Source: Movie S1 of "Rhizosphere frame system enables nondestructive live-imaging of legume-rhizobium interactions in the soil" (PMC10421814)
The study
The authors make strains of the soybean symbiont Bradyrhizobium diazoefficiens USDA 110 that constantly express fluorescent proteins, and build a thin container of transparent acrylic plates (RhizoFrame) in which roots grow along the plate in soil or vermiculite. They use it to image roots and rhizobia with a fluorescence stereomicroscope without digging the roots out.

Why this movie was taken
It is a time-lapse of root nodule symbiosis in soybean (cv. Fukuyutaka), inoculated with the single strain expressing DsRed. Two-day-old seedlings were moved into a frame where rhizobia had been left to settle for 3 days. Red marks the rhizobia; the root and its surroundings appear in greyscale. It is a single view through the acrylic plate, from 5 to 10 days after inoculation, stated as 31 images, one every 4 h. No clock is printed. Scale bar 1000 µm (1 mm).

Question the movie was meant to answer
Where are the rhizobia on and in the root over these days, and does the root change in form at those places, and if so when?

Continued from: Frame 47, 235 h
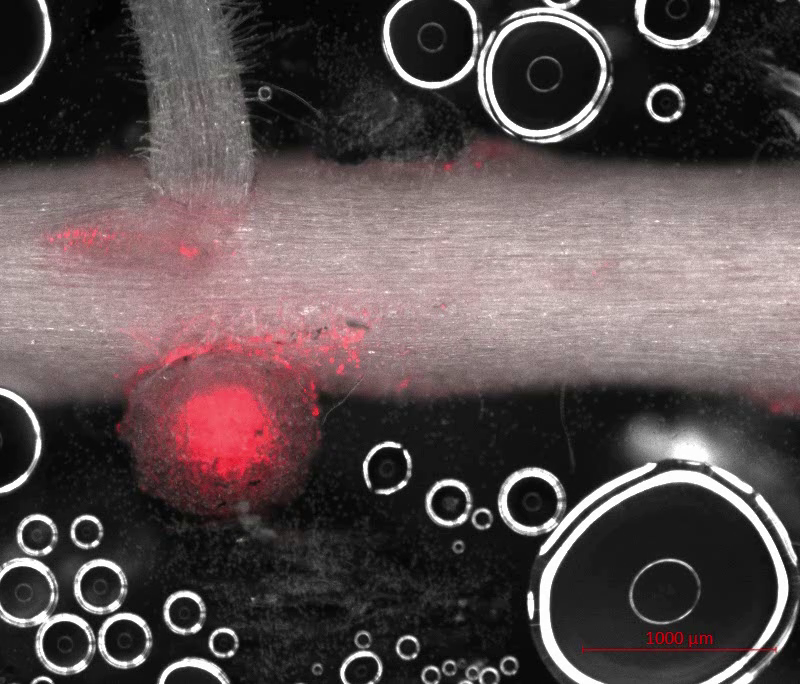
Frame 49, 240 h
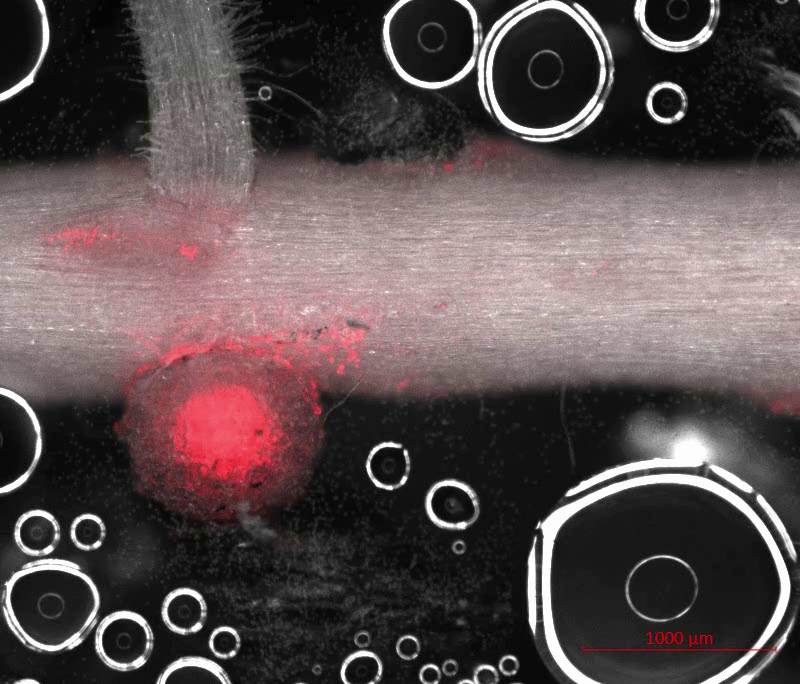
The nodule is still growing as the recording ends, and rhizobia probably continue to occupy more of its core. It widens from about 1.04 to 1.06 mm and its outer edge advances about 0.03 mm, while the adjoining root edge stays put. The strongly labelled core grows from about 0.50 to 0.53 mm, near the measurement limit and possibly exaggerated by saturation. Infected cells are probably still enlarging as bacteria multiply inside them, with the weaker rim consistent with uninfected cortex. Whether nitrogen fixation has begun remains unknown.

Rhizobia at the lateral root's base, along the opposite edge and at the distant flank site persist without measurable new outgrowth. Across the movie, bacteria therefore occupy several sites, but only one becomes a clear nodule. Foci are present at 120 h; the bulge is detectable by about 130-135 h and unmistakable by 150-155 h; the core stands out from about 175 h and brightens steadily to about 215 h. Host control of nodule number could contribute to this selectivity, but so could failed infection or purely superficial colonisation.

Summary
Soybean and *Bradyrhizobium diazoefficiens* build a nodule together. From other work, bacterial Nod factors trigger both infection and cortical cell division; bacteria then enter and multiply inside the host cells of a central zone. DsRed is constitutive, so it reports where bacteria are, not nitrogen fixation.

At 120 h, sparse rhizobia occupied a rough patch on the parent root's flank, opposite a lateral root, with no clear bulge. The tissue beside them was already swelling by 130-135 h, when it projected close to 0.1 mm, and it grew steadily at about 4 µm per hour until 170 h and somewhat faster later. It was an obvious bulge at 150-155 h, a broad dome at 160 h and, by 180 h, a clear nodule about 0.8 mm wide with a weakly labelled core. Soil directly in front was displaced outward while soil farther along stayed put, so the organ probably pushed through it. The core brightened steadily from about 175 to 215 h, then approached saturation. By 240 h the nodule was about 1.06 mm wide, projected just over 0.6 mm and was still growing. Bacterial multiplication within enlarging host cells probably drove the filling. Rhizobia persisted elsewhere without a second definite nodule.

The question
The movie answers this partly. It shows rhizobia on the flank patch, at the lateral root's base, along the root edge on the lateral root's side, and far along the nodule-bearing flank. It shows one clear change of form at such a place: foci at 120 h, a detectable bulge by 130-135 h, an obvious one by 150-155 h, a distinct nodule at 180 h, and a strongly labelled core from about 205 h. Cortical divisions probably began unseen before the first outline change. The low rise on the lateral root's side and the slight fullness at the distant site carry DsRed but did not measurably grow. Bacteria inside the root are inferred from the central core; infection threads and individual cells are unresolved. The movie contains 25 distinct images rather than the stated 31, so the times are approximate; if these images were really 4 h apart, elapsed times would be a fifth shorter and rates a quarter higher.

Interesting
First, visible outgrowth preceded a distinct labelled core by nearly two days. In common bean, cortical division begins at the infection site while the infection thread is still entering (PMC9105610), so organ formation ahead of bulk bacterial multiplication is plausible here, though overlying tissue could hide early infection. Confidence is moderate. Timed, cleared sections with bacterial counts and cell-division markers would test it.

Second, the labelled core rose from about one third of nodule width at 195 h to roughly two fifths at 220 h, and apparently half at 240 h. Infected cells may enlarge, or more cells may fill, faster than the outer cortex grows. Confidence is moderate to 220 h and low after it, because signal then rose on bare root too and the core saturated. Shorter exposures and confocal sections measuring infected-cell number and size would separate these.

Third, rhizobia persisted for days at the lateral root's base without outgrowth. They could be superficial colonies in disrupted tissue, failed infections, or infections restrained by the host. In soybean, root peptides acting through the shoot receptor NARK inhibit further nodules (PMC6384266). Persistence is clear, but its cause is unknown. Sectioning would locate the bacteria; comparing many such sites in wild-type and hypernodulating *nark* soybean would test systemic control of nodule number.

